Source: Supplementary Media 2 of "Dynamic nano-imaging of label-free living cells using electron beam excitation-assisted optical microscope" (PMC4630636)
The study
The authors use an electron beam excitation-assisted optical (EXA) microscope to image unstained cells. A focused electron beam scans a thin Zn2SiO4 film and excites a nano-scale spot of light (cathodoluminescence); the cell, cultured on the Si3N4 substrate, scatters or absorbs that light, which a detector records. Only the region near the substrate is imaged.

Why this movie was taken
It is a magnified time-lapse of a granule in a living MARCO cell (named after the macrophage receptor with collagenous structure; species not stated), in phosphate-buffered saline. There is no dye or fluorescent marker; grey levels come from scattering or absorption, and the paper says granules appear as bright spots. Single panel in a black border. The white circle and the label "Granules" were added by the authors to mark the granule. Imaging was at 1 frame per second (5 kV, 1 nA); the printed clock runs from 250 to 320 s. Scale bar 1 µm.

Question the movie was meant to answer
Can a single unstained granule be followed over time in a living cell, and what, if anything, does its position do?

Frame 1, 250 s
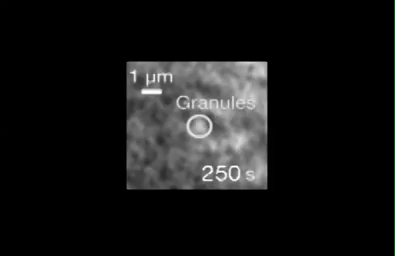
The system is the thin layer of living cytoplasm that a MARCO cell presses against its substrate, and within it one granule, probably a membrane-bound organelle such as a lysosome, endosome or secretory vesicle, though a lipid droplet would also scatter strongly. Nothing here identifies its contents; it stands out because its refractive index differs from the surrounding cytosol.

In other cells, such organelles alternate between two kinds of movement. Kinesin and dynein use ATP to haul them along microtubules, often at several tenths of a micrometre per second or faster, while between runs they jiggle within the cytoskeletal mesh or stay tethered to it. Following this granule each second should show whether it is held, wandering or carried. The cell sits in phosphate-buffered saline, without the nutrients of medium, so active transport could be weakened.

At 250 s the granule is a compact, roughly half-micrometre scatterer, distinct from the darker cytoplasm immediately around it. The surrounding cytoplasm is uneven, with other strongly scattering patches within a couple of micrometres that could be neighbouring granules, clustered organelles or variation in how closely the cell adheres. A single frame gives only the granule's starting position, not whether it is moving.

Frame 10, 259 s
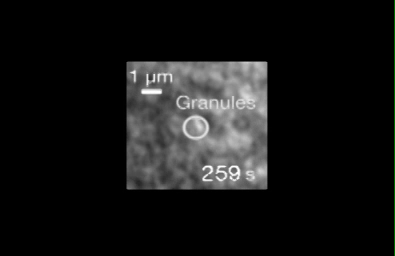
The granule is mostly being held in place over these nine seconds. Its strongly scattering core stays within about 0.1 µm of its starting position, close to what can be resolved against the grainy background. The authors' circle drifts a little farther than the core, so the circle alone would overstate the movement.

Kinesin or dynein pulling steadily at the speeds known from other cells would have carried it micrometres by now, so a sustained motor run is unlikely. The granule is more probably tethered or caged by the cytoskeleton, although opposing motors or a slow drift of the whole cell could also give so little net movement.

From about 253 s the granule looks elongated rather than round. An organelle turning or deforming, or a second vesicle beside it, could produce this, but scattering from the changing cytoplasm around it could too. The larger scattering patch nearby persists while finer texture varies, so its neighbours show no clear shared flow.

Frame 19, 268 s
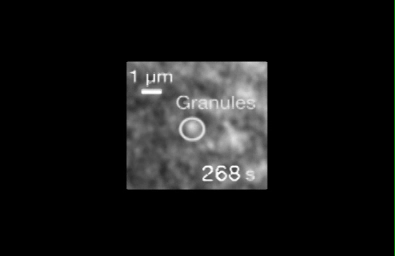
The granule is now creeping through the cytoplasm, so whatever holds it is not rigid. Its core shifts about 0.3 µm away from the large scattering patches, in small, uneven steps: it wavers until about 262 s, and much of the net shift comes after 266 s. Those patches change shape but show no matching shift, which makes drift of the whole cell a weaker explanation.

A net rate near 0.04 µm/s is far below typical kinesin or dynein runs in other cells. A half-micrometre sphere diffusing freely in water would typically cover several micrometres in nine seconds, so the granule is strongly hindered. It probably jiggles in a cytoskeletal mesh that yields or remodels, although brief or opposed motor pulls could give the same step.

The elongation noted earlier fades, leaving a rounder core by 268 s. A lasting change in the organelle's shape is therefore less likely than reorientation, a neighbour passing out of the thin imaged layer, or varying background scattering.

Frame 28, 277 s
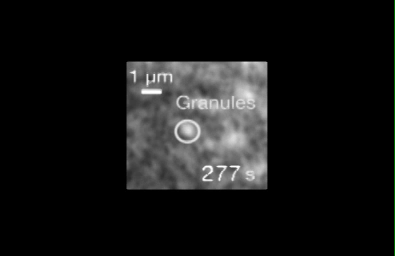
The granule keeps creeping in much the same direction, now about 0.25–0.3 µm farther from the large scattering patch in nine seconds. The cytoplasm around it slides the same way by only about 0.05 µm, too little to carry the granule, and drift of the whole cell becomes still less likely.

The movement is spread across the interval in small steps, with no obvious fast run or return to the start. A fixed tether or unyielding cage fits this poorly. The granule may be riding a slowly remodelling piece of cytoskeleton: in other cells, early endosomes move randomly largely because the fibres that trap them move (PMC10939199). Intermittent or opposed motor pulls could produce the same creep, and a hindered random walk can also keep one heading for this long.

The granule also becomes a tighter, stronger scatterer from about 269 s, peaks at 271–273 s and stays stronger than before through 277 s. The organelle may have come closer to the substrate, or turned so that its elongated profile is seen more compactly; this view cannot separate the two.

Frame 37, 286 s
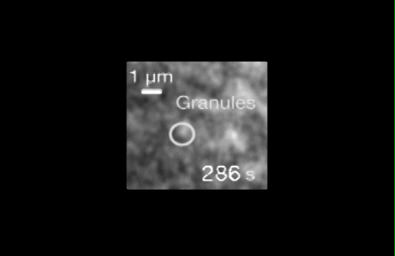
The granule is now losing scattering contrast and spreading out, as it would if it were lifting out of the thin layer of cytoplasm illuminated next to the substrate. Its core is strong to about 279 s and drops within a second or two. It then holds a plateau, with about a third of its contrast gone and a width grown from roughly 0.6–0.8 µm to 0.8–0.9 µm. It remains distinct from the cytoplasm at 286 s. The larger scattering patch nearby stays strong, so a general loss of illumination is unlikely. The granule could instead have turned, changed its contents or come to overlap a second scatterer, and this view cannot separate these from axial movement.

Sideways, the creep nearly stops: the core shifts only about 0.1–0.15 µm in the same direction, with no fast run. The authors' circle advances 0.3 µm, leaving the core off-centre, so the circle no longer follows the strongest scatterer.

If the granule is rising, its motion is three-dimensional and the track underestimates its real path. Loosening from cortical actin, hindered diffusion or motor pulling could each lift it; stalling against a denser part of the mesh would explain the sideways slowing without any lift.

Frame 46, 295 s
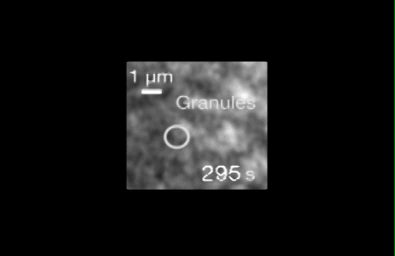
The granule's scattering now appears to separate into a part that stalls and a weaker part that moves on. The stronger, diffuse part stays within about 0.15 µm of where the granule stood at 286 s and keeps most of its contrast. The authors' circle advances about 0.3 µm along the earlier heading and leaves this part under its trailing edge. From about 292 s a faint extension points along that heading inside the circle; by 294–295 s the circle holds only this weak scatterer.

Two overlapping organelles parting would give this picture. So would a vesicle budding from a larger one, or a granule moving on past a patch of cytoplasm that has become more strongly scattering. Nothing here shows which part is the original granule. The authors' circle follows the weaker one; brightness and position favour the stalled one. The dimming inside the circle therefore need not mean that the granule left the illuminated layer.

The cytoplasm elsewhere in the layer stays optically active. The large neighbouring patch persists and slides about 0.1 µm in partly the same direction. Another scatterer about 3.5 µm from the granule strengthens to a peak near 294 s. That second structure may be an organelle approaching the substrate, or a local change in adhesion or packing.

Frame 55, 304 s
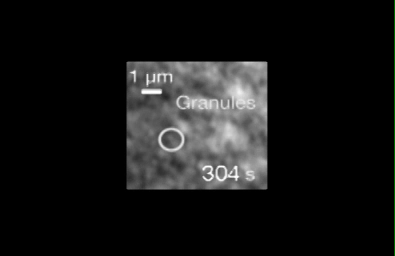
The two parts keep separating. The stalled scatterer remains well above the surrounding cytoplasm, close to the granule's 286 s position, and now lies outside the circle, about 0.85 µm from its centre. The circle has advanced another 0.3 µm along the old heading. It holds a faint scatterer that can be glimpsed from 296 to 302 s but is indistinct at 304 s; over this interval alone it is only slightly clearer than chance patches elsewhere.

The stalled part could be the granule itself, held in denser mesh, with the circle following a different, smaller vesicle. Alternatively the faint part is the granule, farther from the substrate, and the bright remainder is a second organelle or cytoplasm. This view cannot decide between them.

The two larger scatterers persist while their outlines fluctuate, but the cytoplasm is not stationary. Since 250 s the large patch has slid about 0.3 µm, and the texture on the far side of the granule about 0.25 µm, both largely in the granule's direction. This slow shared flow, near 0.005 µm/s, is too slow to account for the granule's earlier creep but may contribute to it.

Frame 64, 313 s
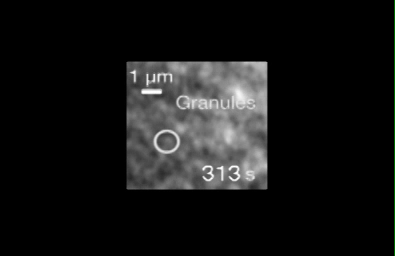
A small body now shows more clearly in the circle, so something does appear to be creeping along the old heading. A rounded scatterer about half a micrometre wide stands out at 306–307 s and again at 310–311 s, weak or indistinct in between and at 304–305 s. It lies near the circle's centre while the circle advances about 0.25 µm. Since about 296 s this body and the fainter glimpses before it lie along one slow path, covering about 0.5 µm by 308 s. A stationary patch would fit them much less well.

Its flicker could be a small vesicle bobbing near the upper limit of the illuminated layer, or simply a weak scatterer close to the noise. Its size would suit the granule, but its contrast is far lower, and the stalled scatterer, now about 0.9 µm away and slowly fading, remains a rival for that identity.

The large neighbouring scatterer contracts from a diffuse patch toward a compact core by 310–313 s without shifting much. Part of an organelle cluster may have left the layer, or local adhesion may have changed; the other large scatterer flickers in place.

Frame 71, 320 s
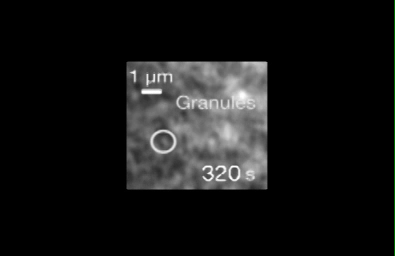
The small body in the circle persists to the end, moving slowly and remaining weak. It is hard to see in any single frame, but consecutive frames show a compact spot that keeps to the circle as it advances about 0.15 µm along the old heading. From 296 to 320 s the spot's path fits this moving course far better than a stationary patch. A slow-moving vesicle is therefore probable, though its late steps are too small to distinguish from rest.

The stalled scatterer fades further, still about 1 µm away. Its loss of contrast could be a slow departure from the layer or a gradual dispersal of material. Both large scatterers broaden and tighten within seconds, so the contraction I read at 313 s was probably reversible flicker. Small axial movements of packed organelles or the adherent membrane could cause this, as could detection noise.

Across the movie, the original granule is securely tracked only to about 286 s, creeping about 0.7 µm without a sustained fast run. Meanwhile the surrounding cytoplasm has slid 0.2–0.4 µm, mostly in a similar direction. This fits a yielding mesh that itself moves, with extra displacement from motor pulls or hindered diffusion; directed transport is not established, and which late scatterer is the granule remains open.

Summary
The system is the thin layer of cytoplasm a living MARCO cell presses against its substrate, where an organelle moves only as far as cytoskeleton, motors and neighbours allow. From 250 to about 259 s the granule stays nearly held. It then creeps in small steps, tightening and scattering more strongly from about 269 s, and reaches roughly 0.7 µm from its start by 286 s: about 0.02 µm/s on average, without a sustained fast run. At about 280 s it loses a third of its contrast, broadens and nearly stops.

After that its scattering appears to separate. A stronger, diffuse part stays near the 286 s position and fades slowly. A small, faint part keeps along the old heading, inside the authors' circle, to about 1.8 µm from the start by 320 s. Meanwhile the surrounding cytoplasm slides 0.2–0.4 µm, mostly in a similar direction. In the authors' wider movie of this cell this region moves while much of the field stays still, and their second granule group moves about 0.4 µm the other way, so drift of the whole sample is excluded. A yielding, slowly flowing mesh probably accounts for part of the creep; motor pulls or hindered diffusion must supply the rest.

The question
The movie answers partly. One unstained granule can be followed in a living cell for about 36 s, and its position changes by about 0.7 µm, well above the uncertainty of about 0.1 µm in clear frames. Labelled lysosomes elsewhere run at about 0.6 µm/s and diffuse over a micrometre in ten seconds (PMC3908945), so this granule is strongly restrained.

After 286 s the circle follows a faint body that is convincing only when many frames are taken together: from 296 to 320 s it fits a moving path better than a stationary patch. Whether that body is the same granule is not shown, because a brighter scatterer stays behind. Directed transport, hindered diffusion and carriage by cytoplasmic flow are not separated by this single track.

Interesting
First, one scatterer seems to become two at about 290 s. This could be a vesicle budding from a larger organelle, or two overlapping organelles parting. I am fairly confident that a bright part stays and a faint part moves, but not of the cause. EXA alongside a membrane dye and an endosome or lysosome label would tell. In CHO cells expressing MARCO, half-micrometre MARCO-containing puncta can carry autophagosome and lysosome markers (PMC4636388); whether this granule is such a body is a guess.

Second, neighbouring cytoplasm slides together at about 0.005 µm/s, next to what the authors label the nucleus in the wider movie. Nuclear movement, cortical contraction or cell retraction could drag it, and the scanning beam or buffer might provoke it. Labelled actin and nucleus, before and after blebbistatin or latrunculin, with beam-dose and medium controls, would test this.

Third, the granule's contrast rises at 269 s and falls at 280 s while neighbours persist. It may approach and leave the substrate, though turning or a changed refractive index fits too. Simultaneous TIRF and confocal imaging of a labelled organelle would separate these.

